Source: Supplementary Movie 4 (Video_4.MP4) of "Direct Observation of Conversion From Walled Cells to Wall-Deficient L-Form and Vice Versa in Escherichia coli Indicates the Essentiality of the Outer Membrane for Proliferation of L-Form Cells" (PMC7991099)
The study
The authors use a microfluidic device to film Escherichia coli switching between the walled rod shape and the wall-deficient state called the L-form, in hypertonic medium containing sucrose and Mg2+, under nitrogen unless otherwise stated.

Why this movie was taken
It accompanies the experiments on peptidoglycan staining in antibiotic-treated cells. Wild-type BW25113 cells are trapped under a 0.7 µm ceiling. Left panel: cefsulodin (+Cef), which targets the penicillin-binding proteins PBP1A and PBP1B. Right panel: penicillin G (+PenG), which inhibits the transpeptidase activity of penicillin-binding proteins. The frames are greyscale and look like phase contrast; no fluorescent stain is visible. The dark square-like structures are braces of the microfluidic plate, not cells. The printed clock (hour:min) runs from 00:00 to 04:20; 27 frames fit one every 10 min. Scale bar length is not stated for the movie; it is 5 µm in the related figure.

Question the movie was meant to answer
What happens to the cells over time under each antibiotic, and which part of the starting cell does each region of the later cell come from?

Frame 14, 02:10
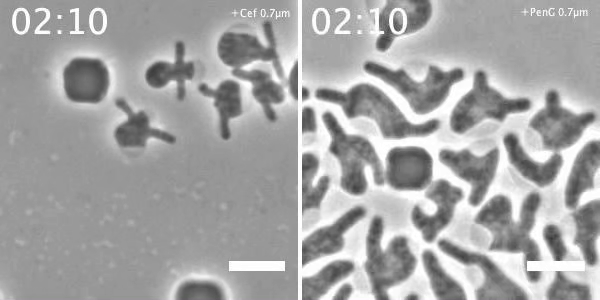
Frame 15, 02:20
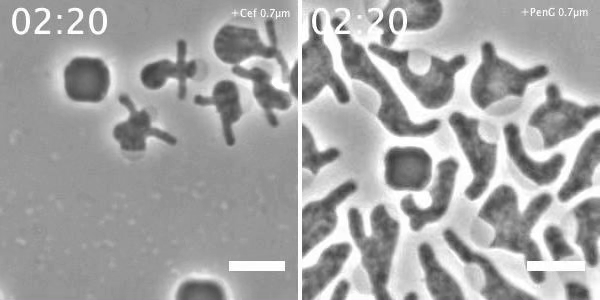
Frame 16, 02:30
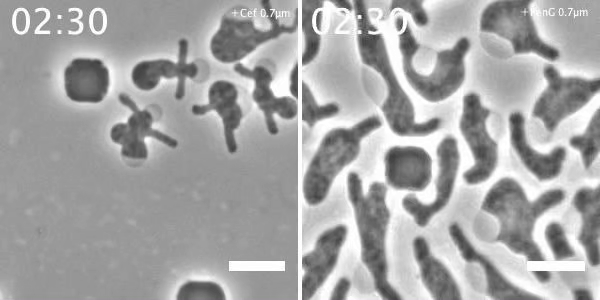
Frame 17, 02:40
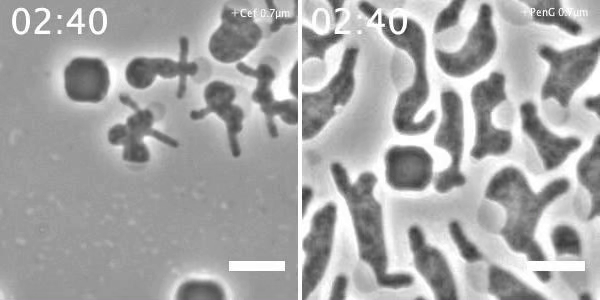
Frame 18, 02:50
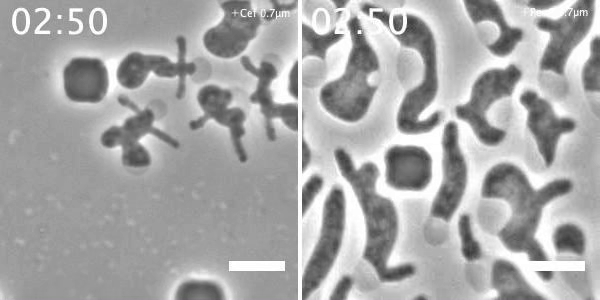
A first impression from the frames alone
The dense cytoplasm often curves inward where it meets a pale compartment, suggesting that the compartment is at equal or higher pressure than the cytoplasm. Frames: from about 02:10 the sharp edge between dense body and pale compartment is often flat or concave on the cytoplasmic side. Examples are the C-shaped and arching penicillin G cells wrapped around lens-shaped or round pockets, the flat edge of the upper-right cefsulodin body, and the lower cefsulodin lobe, which becomes a crescent under its dome by 04:20. The dense bodies keep enlarging, so shrinkage is not the whole story. Established: for a tense fluid interface, the bulge points toward the lower-pressure side, and turgor normally pushes cytoplasm outward. Inference: if this edge is the inner membrane under tension, the enlarged periplasm would match or exceed cytoplasmic pressure, so the outer membrane would carry the load. This goes beyond saying that the pocket is large, because it predicts the sign of a pressure difference.

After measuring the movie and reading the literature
Bacterial cytoplasm bends inward beside swollen periplasm pockets
In wall-less E. coli under penicillin G, the dense cell body curved inward against its swollen pale pocket at 15 of 17 chosen pockets, but under cefsulodin only 1 of 7 clearly did, so the shape is real yet does not measure pressure by itself.

What is missing comes first: reading pressure from this edge needs labelled membranes, depth information and osmotic or puncture tests, and these movies offer none. The one puncture-like event, a lysis at 04:00, gave no support to a strongly overpressured pocket. Its pocket stayed sealed and rounded up, but its hand-outlined area fell about 12% in the first frame and then nearly recovered.

The shape itself is real under penicillin G. At 15 of 17 chosen pockets the dense body is concave toward its pale pocket in every trace; one pocket changes from convex to concave, and one is convex. Under cefsulodin the first reader's claim mostly fails: 1 of 7 lobes is clearly concave and 5 are convex in every trace. The cited upper-right body is flat to convex, and the cited lower lobe is only weakly concave at the end, with tracings that disagree.

All four other movies opened contain concave edges, most strikingly crescents at 1.1 µm. They also contain flat and convex ones, including most fosfomycin cells. One penicillin cell deepened until 08:00, flattened by 12:00 with drug present, and turned convex after removal. By eye, 6 of 6 visible penicillin bodies were concave at 08:00 and none was a crescent at 18:10, but three large cefsulodin interfaces stayed concave after drug removal. So restored wall growth is not a general switch.

What does it mean? A tense inner membrane with strong outward turgor across it should bulge toward the pocket, so the penicillin crescents argue against a large pressure drop there. Near-equal pressures, with shape set by membrane area, attachments and wall, explain the mixed signs best, but this is inference. The membrane may be slack, and in a 0.7 µm gap the unseen vertical curvature can be several times the visible one. Higher periplasmic pressure remains possible for penicillin cells only, at about 12%.

The idea is not new: an isoosmotic periplasm with turgor held by outer membrane and wall is already argued, and a lysis model discusses the alternative and calls for more evidence. The source paper shows these shapes in Figures 1-4 and Supplementary Figure 2, and measures periplasm area in Figure 4 and Supplementary Figure 3, but I found no comment on curvature or pressure. What is left as new is a modest count of edge shapes, scored as a new case of a known kind.

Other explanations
1. Periplasm truly above cytoplasmic pressure, tense inner membrane (about 12%). For: deep penicillin crescents, rounded pockets, scallops. Against: 5 of 7 cefsulodin lobes convex; mostly flat or convex fosfomycin edges; no clear inflation at the one lysis, area about 12% lower in the first frame after. That event is weak either way: 10-min sampling, neighbours, hand outlines.

2. Slack inner membrane shaped by bending and adhesion, curvature carrying no pressure sign (about 16% as sole cause; may contribute). For: cup-like crescents, amoeboid shapes. Against: smooth round arcs; flicker cannot be seen at 10 min.

3. Residual or renewed wall, or attachments, hold the edge (about 6% as sole cause; may contribute). For: stiff arms beside pockets; HADA retained in cylinder-derived parts under cefsulodin and, weaker, penicillin; angular bodies after penicillin removal. Against: angular change starts before removal; three cefsulodin interfaces stay concave after removal; penicillin edges deepen for hours.

4. Out-of-plane curvature. In a 0.7 µm gap it can reach about 2.9 per µm, against about 0.5 per µm in plane (calculation; scale 5 µm per bar). This undercuts any pressure reading from the in-plane sign, including mine. It is a caveat on all readings, not an exclusive rival.

5. Vacuole inside the inner membrane (about 4%). For: closed body survives lysis. Against: outer edge continuous with the cell outline; paper calls it periplasm.

6. Phase halo artefact (about 2%): sags of tens of pixels are too large, though near-flat values could be affected.

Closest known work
Nearest opened: PMC5797765 (keyword passages). It states that in Gram-negative bacteria turgor is sustained by outer membrane plus wall and the periplasm is isoosmotic with the cytoplasm, citing Erickson 2017. Same: pressure equality. Differs: normal dividing cells, argued without micron-sized pockets. Left as new: only the counted edge shapes and sign changes in L-form movies, not the pressure idea.

PMC8372035 (keyword passages): lysis model with turgor across all layers; discusses the isoosmotic periplasm as an alternative with the outer membrane bearing the load, and says further studies are needed. Differs: walled, bulging cells.

PMC7582836 (keyword passages): spheroplast review; in Deinococcus grandis outer-membrane synthesis outpaces inner-membrane synthesis, and the outer membrane resists low osmotic pressure better. Same kind of swollen periplasm; no pressure reading from edge curvature in the passages returned.

PMC7991099 (source, opened): same shapes and periplasm areas; no curvature or pressure reading found.

Abstracts only, not opened: PMC8141598 (isoosmotic argument), PMC7264237 (vacuoles in enlarged cells), PMC10469335 (outer membrane as load-bearing). Osawa and Erickson 2019 known only through the source text.

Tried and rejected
Fixed-threshold contours failed on many haloed penicillin edges and were replaced by gradient paths. Late C1 paths were mis-snapped in all three tracings and disagree in sign. First plotting script failed on a missing module. Lysis as a natural puncture test: undecided, no inflation. Pocket grey level stayed 162-167 across lysis, so no visible filling with cytoplasm. 'Restored wall synthesis flips the edge' was tested on more bodies and rejected as a general rule. Eight literature searches showed no published pressure reading from inner-membrane curvature in L-forms among the openings returned; absence is not proof.

